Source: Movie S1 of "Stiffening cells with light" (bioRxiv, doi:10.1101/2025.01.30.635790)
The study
The authors hold single living cells with glass micropipettes, deform them, and test whether exciting a fluorescent probe inside the cell affects how the cell deforms.

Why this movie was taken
It is a first, simple test of shape recovery. A human CD4+ T cell loaded with the calcium probe Fluo-4 is held by a micropipette (left) and pressed for a few seconds against a rigid wall, which is a second, larger, filled micropipette (right). The holding micropipette is then rapidly retracted. The cell is pressed once with no excitation light and later a second time; while it is deformed the second time, blue light exciting Fluo-4 is turned on at 100% lamp power and left on. A star symbol marks light on. The view is a single grey transmitted-light panel from the side; Fluo-4 fluorescence is not displayed. Room temperature. Printed clock in minutes:seconds, 00:00 to 04:37, about one frame per second. Scale bar 5 µm.

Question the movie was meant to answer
How does the shape of the same cell behave after pressing, with and without excitation of Fluo-4?

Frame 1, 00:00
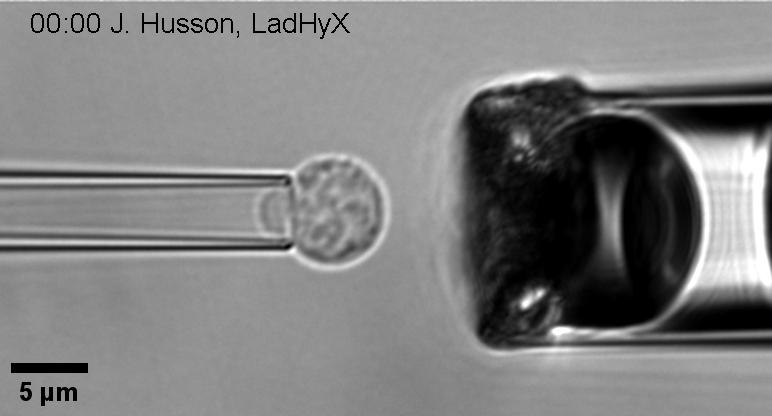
A single resting human CD4+ T cell is held by gentle suction, not yet pressed and with no excitation light (there is no star). Its free part is nearly spherical, roughly 6.5 µm across, with a smooth outline. A short rounded tongue, about 2 µm long, is drawn into the holding pipette, and about 5 µm of medium separates the cell from the rigid wall. The tongue is already smoother than the mottled body, so aspiration alone probably draws in organelle-poor cytoplasm and leaves the nucleus outside.

From other work, a T cell is mostly nucleus with a thin rim of cytoplasm, enclosed by a contractile actin-myosin cortex under a folded plasma membrane. T cells flow into pipettes like highly viscous drops with a cortical tension near 150 pN/µm (PMC10225623), which rounds the cell while the interior resists deformation. After a brief squeeze, tension and any stored elastic energy should restore the round shape, at a rate set by internal viscosity. The mottling is refractive-index texture, probably chromatin and organelles, though the nuclear boundary cannot be traced.

The experiment asks whether exciting Fluo-4 changes that recovery. Excited dyes can generate reactive oxygen species, which could crosslink or otherwise damage proteins and lipids; heating or calcium changes are alternatives. Pressing the same cell first in the dark makes it its own control, although the second press also follows an earlier deformation. The round shape now is the reference for judging recovery.

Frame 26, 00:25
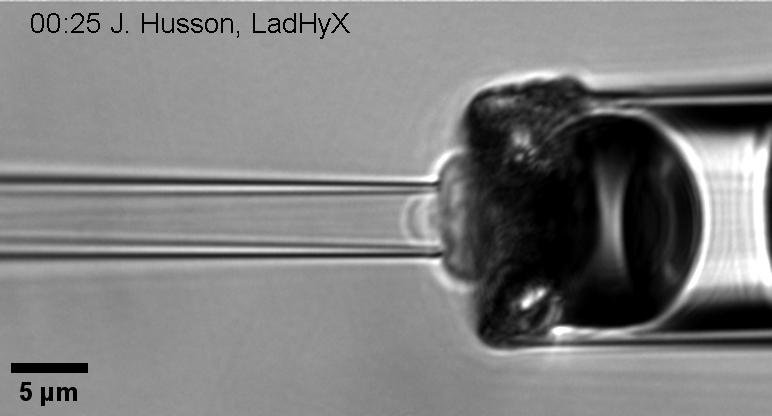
The T cell is undergoing its first compression in the dark (no star), changing from a near-sphere into a flattened disc between pipette tip and wall. It reaches the wall by 00:08, is strongly flattened by 00:12 and stays so through 00:25 with little further change. Its visible length outside the pipette falls from about 6 to roughly 2 µm, though the wall's dark edge may hide part of it, while its width grows from about 6.5 to nearly 8.5 µm.

This sideways bulging fits a nearly incompressible cell displacing cytoplasm and probably deforming its nucleus. The tongue in the pipette barely lengthens, so most displaced material goes outward. A flatter cell needs more surface, probably supplied by unfolding membrane reserves, known in lymphocytes. The rim stays smooth, with no visible blebs or rupture.

Stress may be relaxing through cortical remodelling or viscous flow during the hold, but shape at fixed spacing cannot show this; release will test how much elastic recoil remains.

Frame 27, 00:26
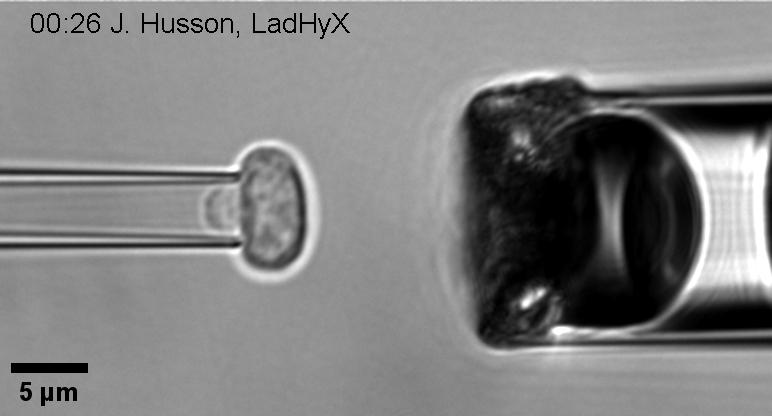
The T cell is now free of the wall but has not yet sprung back, so its shape recovery is slower than its release. Within about one second the holding pipette retracts some 13 µm, and the cell comes away cleanly, with no visible tether or torn membrane, so any adhesion to the wall was weak. Still in the dark, it remains a flattened disc about 4 µm long outside the pipette and 8 µm wide, with its far face only gently curved.

A purely elastic body would have rounded almost at once, so the lag points to viscous resistance from the cytoplasm and nucleus, and probably to stress lost through cortical remodelling during the hold. Some recoil may already have occurred, since about 2 µm of length was visible before, but the wall's edge then hid part of the cell. Drag from the medium at this speed is probably far too weak to keep the cell flat. The smooth rim and similar tongue suggest an intact cell. Whether it rounds up over the next seconds will set the dark baseline.

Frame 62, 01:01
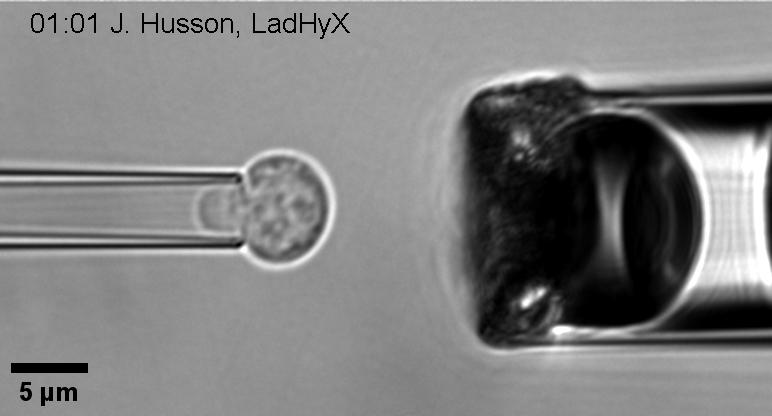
The T cell is recovering its round shape in the dark, which sets the baseline for this cell: it was deformed but could still restore itself. Between 00:26 and 01:01, its free part lengthens from just over 4 to about 5.5 µm and narrows from 8 to about 6.6 µm, close to its starting shape. The return decelerates throughout, about half done after 12 seconds, 70% after 18 and 90% by 01:01, which corresponds to a relaxation time of about 15 seconds.

This fits a viscous cell pulled round by cortical tension, perhaps with some elastic recoil of the nucleus and cytoskeleton; the drive weakens as the cell rounds. Published human T-cell values at room temperature, a tension near 150 pN/µm and a viscosity near 720 Pa s (PMC10225623), would give a time of this order for a cell this size, although that viscosity refers to faster flow. Active myosin contraction maintains such tension but cannot be separated here from passive recoil. The membrane excess is probably refolded, as no blebs appear.

The tongue lengthens by about 0.5 µm, probably creep under continued suction, which may account for the slight shortfall in free length. A small crease beside one pipette lip may mark the surface rounding away from the rim.

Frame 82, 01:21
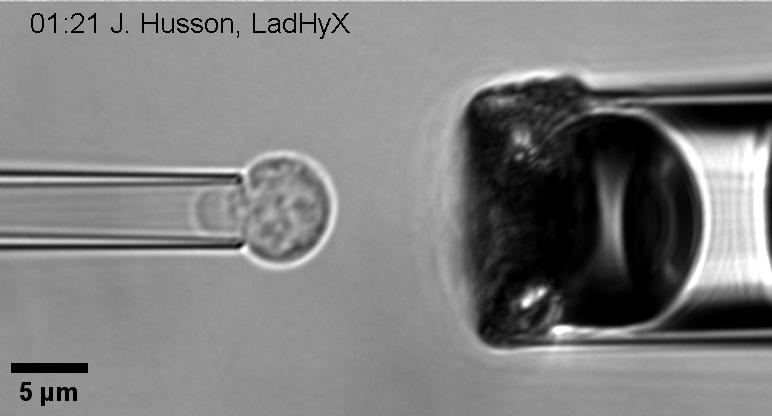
The T cell has essentially finished recovering from its dark compression and now holds a steady rounded shape. Over these 20 seconds its free part stays close to 5.6 µm long and 6.5 µm wide, with only about 0.1 µm of further rounding. This plateau, almost a minute after release, is what a relaxation time of about 15 seconds predicts: the drive to round up is nearly spent, and cortical tension is probably close to balance with the suction and the pipette rim.

The tongue barely advances, so any creep under suction has become very slow, as expected if the cortex there still bears load. The rim remains smooth, without blebs, and the interior keeps its mottled texture, so the first press left no visible damage. There is still no star. The cell therefore enters its second test nearly round, although hidden changes in its cortex or nucleus cannot be excluded.

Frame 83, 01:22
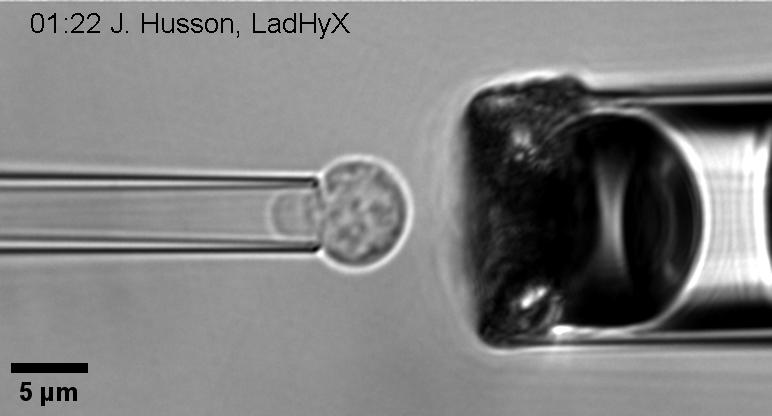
The T cell is carried toward the wall for its second press but is not yet loaded, so it keeps the shape it recovered in the dark. In about one second the pipette advances roughly 5 µm, leaving just under 4 µm of medium ahead of the cell. The free part stays about 5.6 µm long and 6.5 µm wide, and the tongue does not measurably lengthen or slip. The mottled interior travels as one pattern without visible rotation or flow, so the cell moves as a single body gripped by suction.

This supports the earlier view that fluid drag is negligible: at this speed it should be below a piconewton, probably far too little to deform a tensed cortex. Any flattening that follows can therefore be attributed to wall contact. There is still no star, so the cell begins this approach without excitation, and this nearly round shape is the reference for the second test.

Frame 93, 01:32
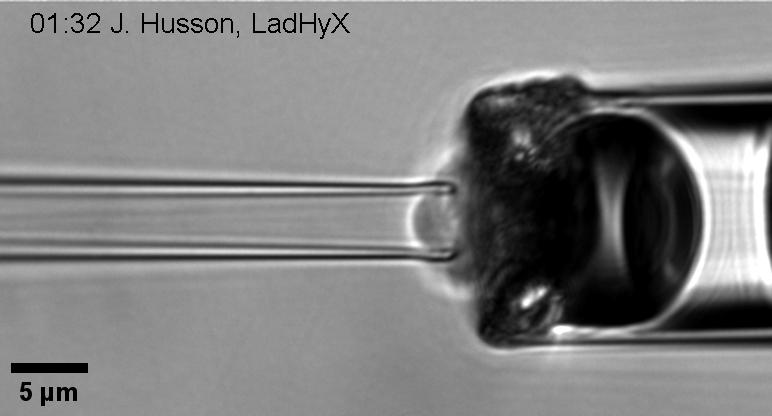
The T cell is undergoing its second compression, still in the dark (no star), so none of this deformation can be attributed to excited Fluo-4. It meets the wall at about 01:24–01:25, flattens progressively through 01:29, then is held nearly steady. The squeeze looks more severe than the first: the pipette lip comes about 1 µm closer to the wall, leaving only about 1 µm of cell visible between them, although the wall's edge hides some. Its margin reaches about 8.5 µm, as in the first press, before it blurs.

The tongue stays about 3 µm long, so most displaced volume again goes sideways. At 01:29 it suddenly looks denser and more sharply bordered, but the pipette lip changes appearance and the cell margin blurs at the same moment. A change in height or focus is therefore the simplest explanation, and nothing here shows organelles or nucleus being pushed into the tongue.

The hazy margin shows no obvious rupture, though small blebs could be missed. Because the two presses are not identical, a slower later recovery could partly reflect greater strain, not light alone.

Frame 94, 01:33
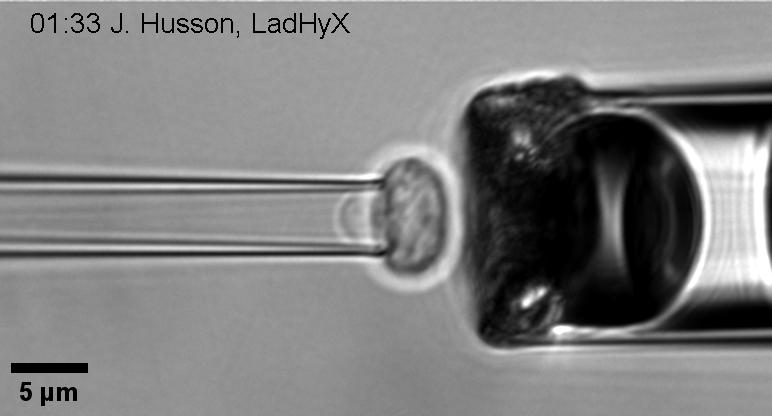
The T cell has been lifted off the wall from its second press and is still flattened, again lagging behind the pipette. Within about a second the pipette retracts roughly 4 µm and the cell leaves the wall without a visible tether, its rim smooth and free of obvious blebs. Its free part is a disc just under 4 µm long and about 7.5 µm wide, close to its form just after the first release. The second squeeze looked harsher, but this similar starting shape makes the two presses more comparable, although hidden damage may differ.

The tongue stays about 3 µm long and is again smooth and clear, as it was before the squeeze, which supports a focus or height change as the cause of its dense look. A bright band now crosses it near the mouth, most simply the halo of the flattened body's rim. The tongue probably remains mostly organelle-poor cytoplasm, with the nucleus kept outside the narrow bore.

There is still no star, so this deformation and initial recoil occurred in the dark. Only about 3 to 4 µm separates the pipette lip's cell from renewed contact at most, so this may be a brief separation, too short to judge recovery against a 15-second relaxation.

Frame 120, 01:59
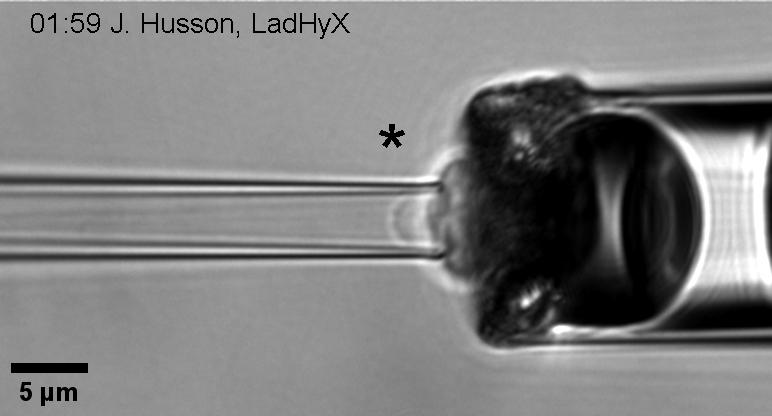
The T cell is now being held flattened while Fluo-4 is excited, so any photochemical change is acting on a deformed cell. It stays off the wall for only about two seconds, too briefly to recover, is back in contact by 01:37 and is pressed flatter by 01:42, still in the dark; the star appears at 01:43 and remains. The light has therefore been on for about 16 seconds.

Under light the cell stays nearly unchanged, with about 2 µm visible outside the pipette and a width near 8 µm. The tongue remains about 3 µm long and clear, the interior pattern barely changes, and no blebs or rupture appear. Excited dye may be producing reactive oxygen species that crosslink cytoskeletal, nuclear or cortical proteins in this flattened arrangement, but confinement would hide stiffening. The hold already exceeds 20 seconds, longer than the first, so extra stress relaxation could also slow recovery; release must show how much recoil remains.

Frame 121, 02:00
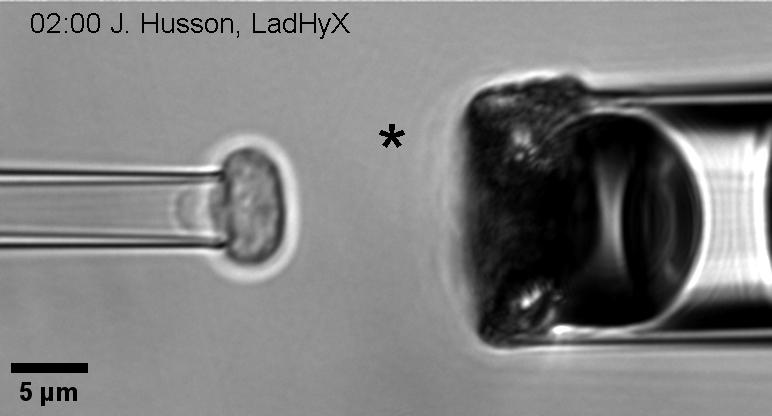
The T cell is released with Fluo-4 still being excited, 17 seconds after the light came on, and it comes off the wall as a flattened disc, so the recovery that matters begins now. Within about a second the pipette retracts some 13 µm. The cell follows without a visible tether or tear, so illumination has not stuck it firmly to the wall. Its free part is about 3.5 µm long and 7.5 µm wide, with a nearly flat far face.

This is broadly the shape seen just after the dark release, but more than half a micrometre shorter, then just over 4 µm. Less immediate elastic recoil would give such a difference, but so could the longer hold or a small focus change. One second is short compared with the roughly 15-second dark relaxation, so viscous lag still explains most of this shape and it is not yet evidence of light-induced stiffening. The smooth rim, mottled interior and clear tongue, roughly 3 µm long, show no obvious rupture or blebbing.

If the cell's mechanics are unaltered, it should lengthen by several tenths of a micrometre within five or six seconds and mostly round up by about 02:20–02:30. Persistent flattening would suggest lost recoil or greatly raised internal resistance, perhaps from photochemical crosslinking, although the longer hold remains a confounder.

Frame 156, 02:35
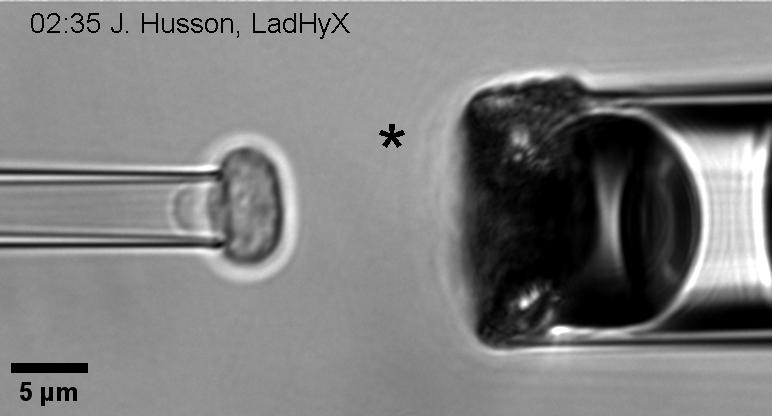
The T cell fails to round up: with Fluo-4 excited, it keeps the flattened shape imposed by the press. Over 35 seconds its free part stays about 3.5 µm long and 7.5 µm wide, changing by no more than about 0.1 µm, whereas in the dark it regained about 1.5 µm, some 70% of it within 18 seconds. The difference is already clear five or six seconds after release, when the dark cell had lengthened by about 0.4 µm and this one not at all. Any remaining relaxation must be over tenfold slower, or has stopped.

The tongue is also nearly static despite presumably continued suction, and the interior keeps the same mottled pattern. Simple loss of cortical tension or ATP-driven contractility should leave a softer cell, probably drawn further into the pipette, so the cell more likely set in a solid-like state. Excited Fluo-4 probably generated reactive oxygen species that crosslinked cytoskeletal, cortical or nuclear proteins in the deformed arrangement; direct light damage or calcium-driven changes remain possible. The slightly longer hold and repeated pressing seem too modest to explain such arrest, but this cell alone cannot exclude them.

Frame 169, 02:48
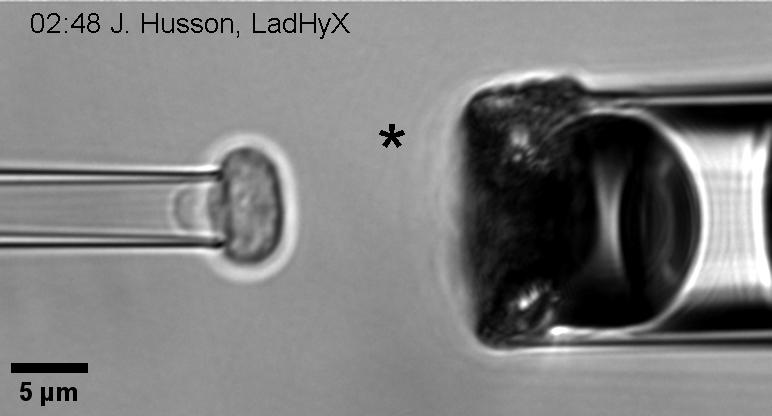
The T cell remains set in its flattened shape, with no measurable recovery over these 13 seconds while Fluo-4 is still being excited. Now 48 seconds after release, about three dark relaxation times, its free part is still about 3.5 µm long and 7.5 µm wide, whereas the same cell had almost finished rounding at this delay in the dark. The tongue and the mottled interior also keep their positions.

This strengthens the case for arrest rather than a modest rise in viscosity, because even slow creep should be accumulating by now. It also argues against progressive swelling or blebbing, so the continued illumination has not visibly ruptured the cell. A crosslinked, solid-like cortex, cytoplasm or nucleus remains the likely explanation, but a shape that does not move cannot say which of these holds it.

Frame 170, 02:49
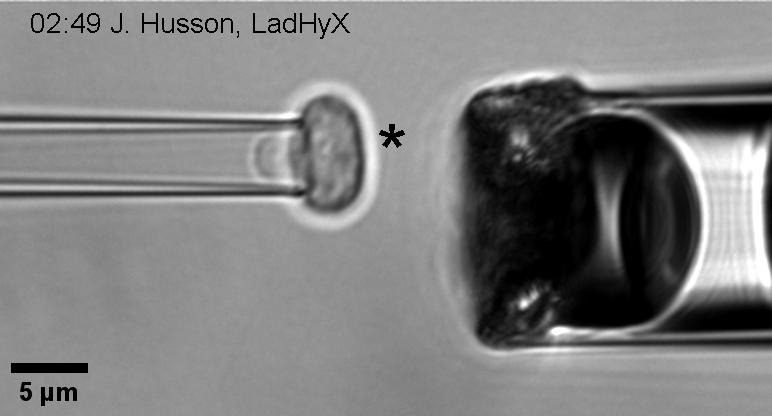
The T cell keeps its flattened shape while the holding pipette carries it about 6 µm in one second, forward toward the wall and also sideways, with Fluo-4 still being excited. It travels as one rigid body: the free part stays about 3.5 µm long and 7.5 µm wide, the mottled interior moves without visible rotation or rearrangement, and the clear tongue neither slips nor lengthens. Suction therefore still grips the cell, and its rim shows no blebs or tears.

This adds little evidence for stiffening. Drag at this speed should be about half a piconewton, and the same cell also kept its shape when moved at a similar speed in the dark. It does show that the flattening needs no wall contact, since more than 6 µm of medium still separates them. Only a new load could show whether the probably crosslinked cell now resists deformation, as opposed to merely failing to recover.

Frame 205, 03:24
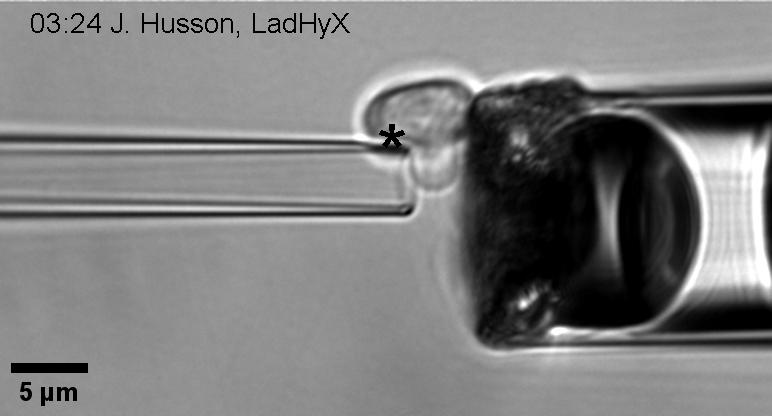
The T cell is levered out of the holding pipette and behaves like a soft solid: its flattened body keeps its form, and its tongue bends and then springs back. Carried to the wall's corner by 02:55, it begins to tip at 03:02–03:04, with the tongue still caught in the bore while the body turns, so the tongue is bent at its base. At 03:06–03:07 the tongue is skewed into a funnel against the pipette lip. By 03:10 it is free and again a straight, round-tipped plug standing perpendicular to the body, about 3 µm long and just over 3 µm wide, and it shows no visible retraction through 03:24. The body remains roughly 4 by 7 µm.

This substantially strengthens the case for a solid-like state. Pipette walls and suction no longer shape the tongue, yet it recovers within a few seconds to its moulded form, not to a sphere, as if that form had become the cell's new elastic rest shape. It is therefore compliant rather than rigid, and cortical tension fails to pull it back for about 14 seconds, close to the dark relaxation time. Tongue recovery was not tested in the dark, and glass still touches the body.

Excited Fluo-4 probably caused crosslinking that includes the cortex, though a persistent membrane bulge in the tongue could look similar. The cell survives this handling without visible tearing.

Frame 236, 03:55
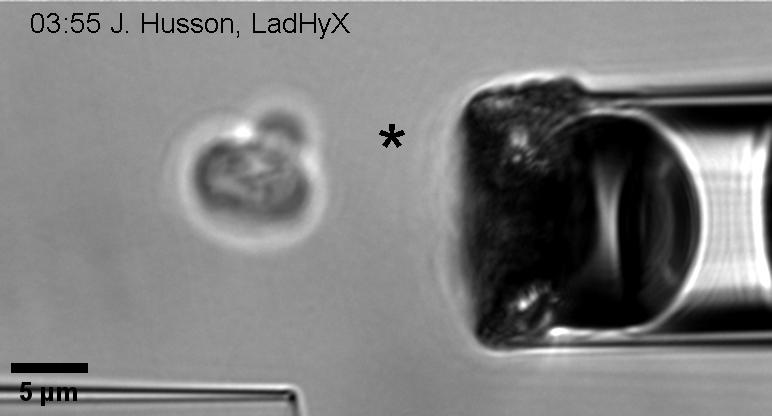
The T cell is now entirely free, yet it still holds the flattened body and protruding tongue pressed into it earlier, with Fluo-4 excitation continuing. By 03:33 the tongue has been drawn back into the bore, skewing at the mouth on the way and straightening again once seated. At 03:38 the cell tips partly out, is seated again at 03:39 in the same shape, and is let go at 03:40, probably by reversed pressure. It then drifts and tumbles for at least 15 seconds, turning the tongue from the pipette side to point away from it, and body and tongue turn together.

This removes the last caveat about glass contact: no suction, rim or wall holds this shape, so the cell itself must. Its repeated return to one form after being bent again fits an elastic rest shape reset by the press. Seen sharply at 03:45, the tongue is a smooth, round-ended knob about 3.5 µm across, only slightly wider than the bore that moulded it, so swelling there is slight at most.

The body still measures roughly 7.5 µm by 5–5.5 µm at 03:55, almost two minutes after leaving the wall, but tilt and defocus probably inflate its thickness and could hide slight rounding. Light-induced crosslinking of cortex and interior remains the likeliest cause, but shape alone cannot identify the molecules involved.

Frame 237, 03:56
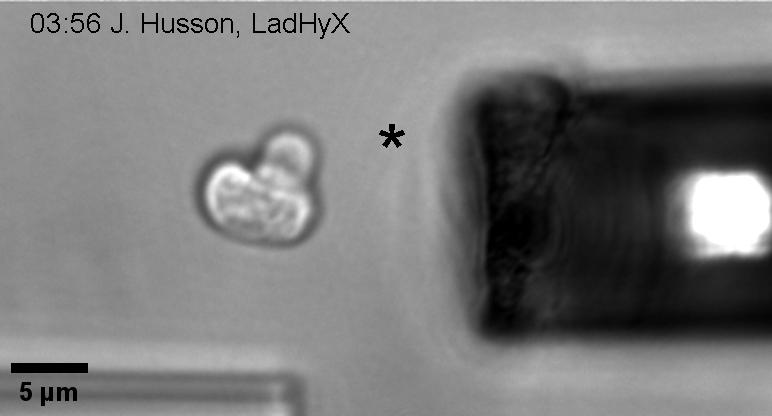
The T cell does not change shape in this second. The focus moves through it while both pipettes blur, so the cell lies at a different height from the glass and is truly unsupported; it is probably sinking. Fluo-4 is still being excited.

The body is still a flattened disc, about 7 µm wide and roughly 4 µm thick at mid-body, so the thicker body a second earlier was largely defocus. The tongue is a blunt, round-tipped projection about 3 to 3.5 µm long. It looks about 3 µm wide, but its edges are seen on the other side of focus, with contrast reversed, so this width cannot be compared with the knob seen sharply a few seconds before.

A sharp cleft separates one side of the tongue from a shoulder of the body that curves back beside it, probably an imprint of the pipette lip. Cortical tension should readily smooth so tight a fold, so its survival almost two minutes after release favours a cortex fixed in place, probably by crosslinking. The outline remains continuous, without visible blebs elsewhere.

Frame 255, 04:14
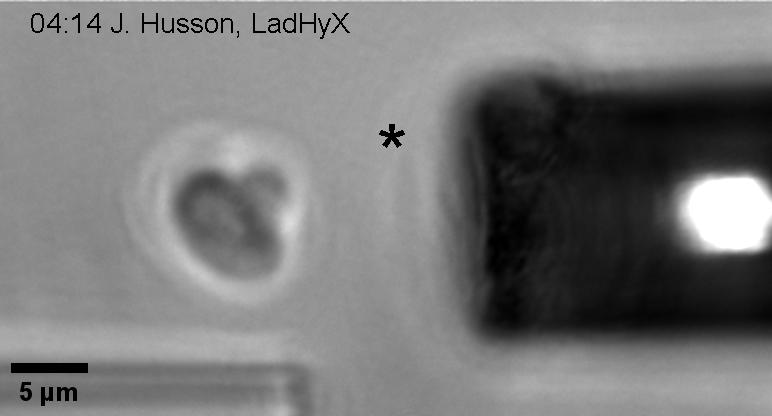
The T cell drifts and turns as one piece, still locked in its pressed form with Fluo-4 excitation continuing. It rotates by roughly 25–30°, mostly by 04:02, and the tongue turns with the body without bending at its base. Through 04:11 the body stays an elongated bean, about 7–7.5 µm by 4–4.5 µm, with the tongue projecting about 3 µm. That is over two minutes after release, more than eight dark relaxation times. The cell passes steadily out of focus, as expected if it is sinking, and the tongue's sudden shortening and fading at 04:14 are better explained by defocus, perhaps with tilt, than by retraction.

A clear, smooth tongue meets the granular body at a sharp boundary with a notch on each side, probably the pipette lip's imprint. The tongue is therefore mostly organelle-poor cytoplasm, with nucleus and organelles largely excluded, as it was when first aspirated. Sharply focused at 03:59, it is a rounded dome about 3.7 µm across, so the narrower plug at 03:56 was a focus effect and not a different shape. A bleb-like bulge remains possible there, but the unrelaxed body and notches still favour a probably crosslinked cortex and interior.

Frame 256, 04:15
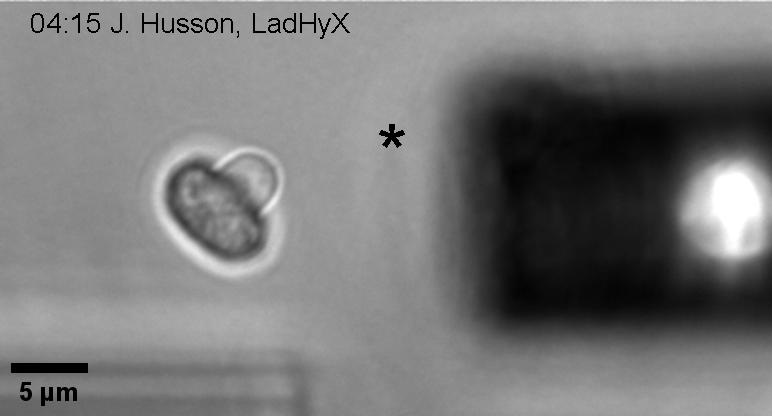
The T cell still holds both its pressed body shape and its domed tongue. With focus restored while excitation continues, the tongue is seen at full length, confirming that its shortening at 04:14 was defocus. The granular body remains a flattened bean about 7.5 by 4 µm, 135 seconds after release.

The tongue is a smooth, clear dome about 3 µm tall and 3.8 µm across, essentially the width it had when last sharp at 03:59. It is only about half a micrometre wider than the plug seen just outside the pipette at 03:24, and tilt and focus could account for part of that. Slight swelling or a local separation of membrane from cortex is possible, but there is no sign of a bleb growing now.

A smooth dome is also what the round-tipped bore would mould, so the tongue's form alone cannot tell a compliant membrane bulge from a set cortex. The unrelaxed body and its sharp boundary with the tongue remain the stronger evidence, probably reflecting a crosslinked nucleus, cytoskeleton and body cortex. The outline is continuous, but membrane permeability cannot be judged here.

